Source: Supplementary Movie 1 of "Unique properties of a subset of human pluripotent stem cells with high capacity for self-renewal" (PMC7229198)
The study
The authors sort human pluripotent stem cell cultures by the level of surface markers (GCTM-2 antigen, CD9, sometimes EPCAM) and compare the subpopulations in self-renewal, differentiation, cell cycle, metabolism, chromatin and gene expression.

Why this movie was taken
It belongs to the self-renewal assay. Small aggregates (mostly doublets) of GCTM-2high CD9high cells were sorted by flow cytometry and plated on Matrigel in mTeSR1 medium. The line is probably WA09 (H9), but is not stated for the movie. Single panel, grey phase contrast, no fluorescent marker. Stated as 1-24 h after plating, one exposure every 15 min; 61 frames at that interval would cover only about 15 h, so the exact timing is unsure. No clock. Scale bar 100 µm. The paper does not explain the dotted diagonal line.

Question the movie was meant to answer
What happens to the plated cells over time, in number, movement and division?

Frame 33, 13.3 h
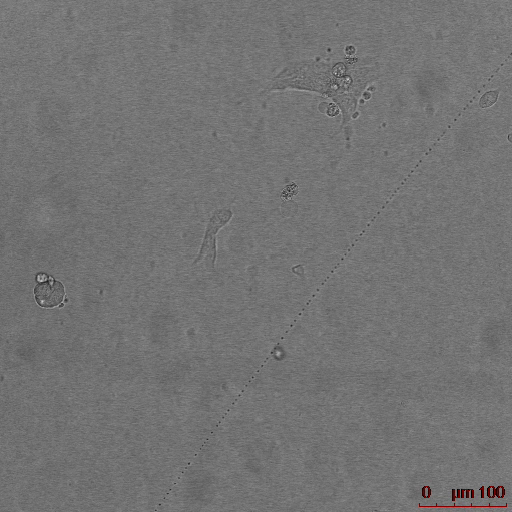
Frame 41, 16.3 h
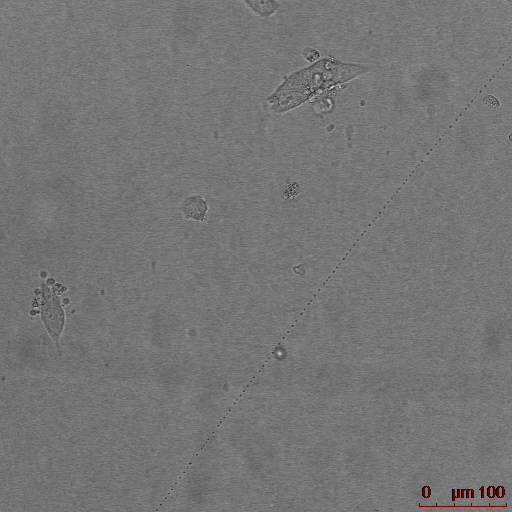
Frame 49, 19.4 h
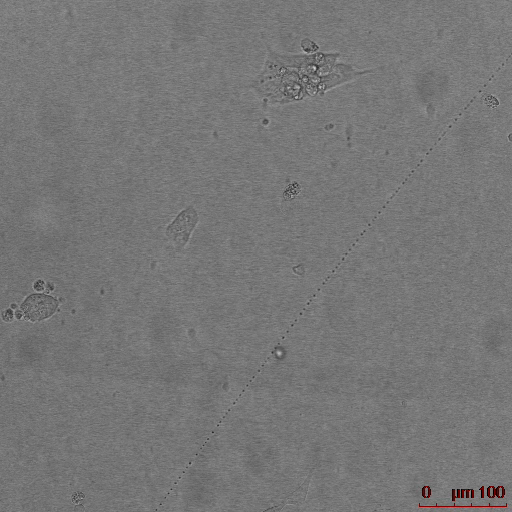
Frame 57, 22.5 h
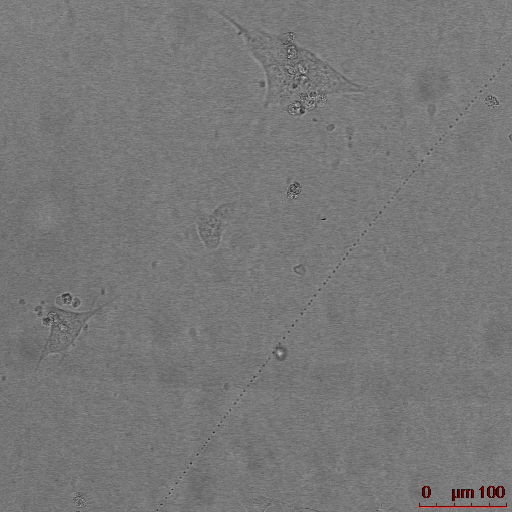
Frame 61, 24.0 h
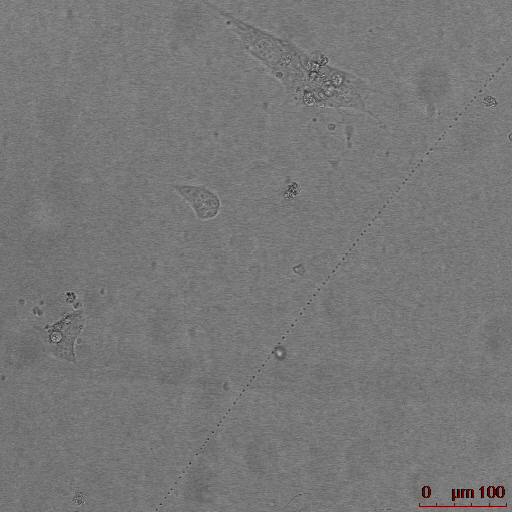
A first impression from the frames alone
A living cell appears to gain a halo of detached bodies during repeated blebbing, then crawls away from them. Seen: at 13.3 h the left group carried only a few bodies. By 16.0-16.3 h roughly ten discrete dark bodies ringed it, and they stayed distinct while the cell respread into a spindle. By 20.6-24.0 h the cell had moved off and fewer bodies remained behind. The notes explain them as debris from one dead member at about 11.7 h. The later rise suggests another source. Inference: some blebs pinch off during contraction, so the cell sheds apoptotic-like vesicles yet survives, perhaps as partial apoptosis followed by recovery. Ordinary blebs usually retract. A second hidden death, or slow break-up of the first corpse, could also produce the bodies.

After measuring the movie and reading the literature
Bodies round a stem-cell clump, source unproven
The 'single living cell' is a clump formed from about seven stem cells, and the round bodies that gather round it most likely come from one or more members that died, but no single death could be followed and some shedding from live cells is not excluded.

The test that would decide the matter, watching a clump member vanish as the bodies appear, could not be run: borders are invisible inside the compact clump and nothing marks death. A substitute, clump area in compact states, showed no consistent loss: 986 and 928 um2 before the ring, 977, 995 and 731 after. The reading below is held at about 70%.

The ring of bodies is real. The detector finds 1-3 objects before frame 22, 5-6 around frames 30-33, 12-13 around 39-42 and 7-11 late, with 0-1 in an empty control box. About ten are visible by eye. Some are left behind and stay fixed while the object shifts about 25 um.

The mistake is in calling the object one cell. At frames 3-4 it is about seven separate cells, and these draw together into one outline by frames 8-12 with no death seen. How many remain later is unknown, so survival of the object does not show that a cell recovered from apoptosis. The rise also starts earlier than stated: a lobed granular body at frame 29 and two refractile bodies at 30. The particle carried before that was picked up from the substrate.

Do blebs pinch off? Of ten bursts picked by eye, five added no bodies at any detector threshold, among them the two before the ring existed (frames 22 and 25). One, at frame 28, was followed by more bodies at every threshold, and four were mixed. The rise thus overlaps blebbing and shedding is not excluded. The largest bodies are granular and 11-12 um wide, against 13.9 um for a mitotic daughter, but most are 4-8 um and total volume is too poorly measured to decide.

Movie 2 offers a clearer parallel. In one clump, cell-sized condensed bodies appear on a flat living sheet; another ends as about four corpses. Bodies accompany all five clumps inspected in the two movies, though they were chosen because bodies were visible.

I infer that at least one clump member died and broke up while others blebbed and respread. The source paper reports only colony persistence or extinction, and its Fig. 1b is too small to show the bodies. Expulsion of dying cells from living hESC colonies is known from PMC4743914. What remains is modest: blebbing and respreading of whole clumps many hours after plating, later than the first-hour window in PMC6414319.

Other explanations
1) Living clump members pinching off blebs, as main source (the first reader's idea without the single-cell premise): about 15%. For: compact clump area not reduced; burst 28 gains bodies at all three thresholds and the whole rise, frames 28-39, overlaps violent blebbing; most bodies are only 4-8 um. Against: 5 of 10 bursts add nothing; first bodies are lobed and granular; 11-12 um bodies are large for blebs. Partial apoptosis followed by recovery of a single cell has no specific support, because the object was never shown to be single.
2) Mixture: a corpse plus some shed blebs in comparable amounts: about 14%. Fits the mixed bursts.
3) Captured debris or focus artefact for most bodies: about 1%. One particle was captured (frames 17-20), but the others first appear against the clump; focus changes sign, not presence.
Whether one corpse breaking up slowly or several deaths gave the bodies is not separable and both lie inside the best explanation. Volumes of roughly 0.7-1.4 daughters at frames 39-61 where most fits worked are compatible with one.

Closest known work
NEAREST, PMC4743914 (opened): phase-contrast time-lapse of hESC colonies, 'as cells within a colony die, they are extruded to the top of the colony', also on healthy colonies, with caspase 3/7 staining. Same: dead cells expelled while the colony lives. Differs: larger colonies, smoke-treated or control.
PMC6414319 (opened): dynamic blebs (retract in 22 s on average, healthy cells) versus apoptotic blebs (64 s, caspase positive) in fresh hESC. Differs: dynamic blebbing fell in about the first hour there; here clumps bleb and respread many hours later.
PMC4110749 (opened): frequent death of hESC daughters after plating.
PMC5655817 (opened): anastasis, recovery after a toxin is removed; not shown here.
PMC10753850 (opened): commentary on blebs becoming vesicles in cancer cells.
PMC4585647 (opened): hPSC behaviours; the searched words gave nothing on extrusion or blebbing.
LEFT AS NEW: only the late repeated blebbing and respreading of small clumps, with source of the bodies unproven.

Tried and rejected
My earlier argument that the outline fell from 1593-1851 um2 (frames 10, 18; hand outlines) to 855-1223 um2 as cells were lost is withdrawn: compact-state tracing shows it was mainly rounding, since frames 24 and 27 already measure 986 and 928. In a check the traces at frames 26, 53 and 60 are visibly wrong and those at 30 and 33 touch bodies; not used. Frames 20 (1576), 21 (1120) and 45 (1497) are spread states.
My earlier claim that summed body volume exceeds one cell is withdrawn: values range from 351 to 1987 um3 and fits failed on granular bodies.
Texture segmentation merged bodies with clump. Bead tracking used wrong coordinates; no drift figure is claimed. A check crashed and was rerun as a check. Failed particle fits at frames 1, 20, 27 discarded. Searches for efferocytosis and dissociation-induced death gave no closer case.

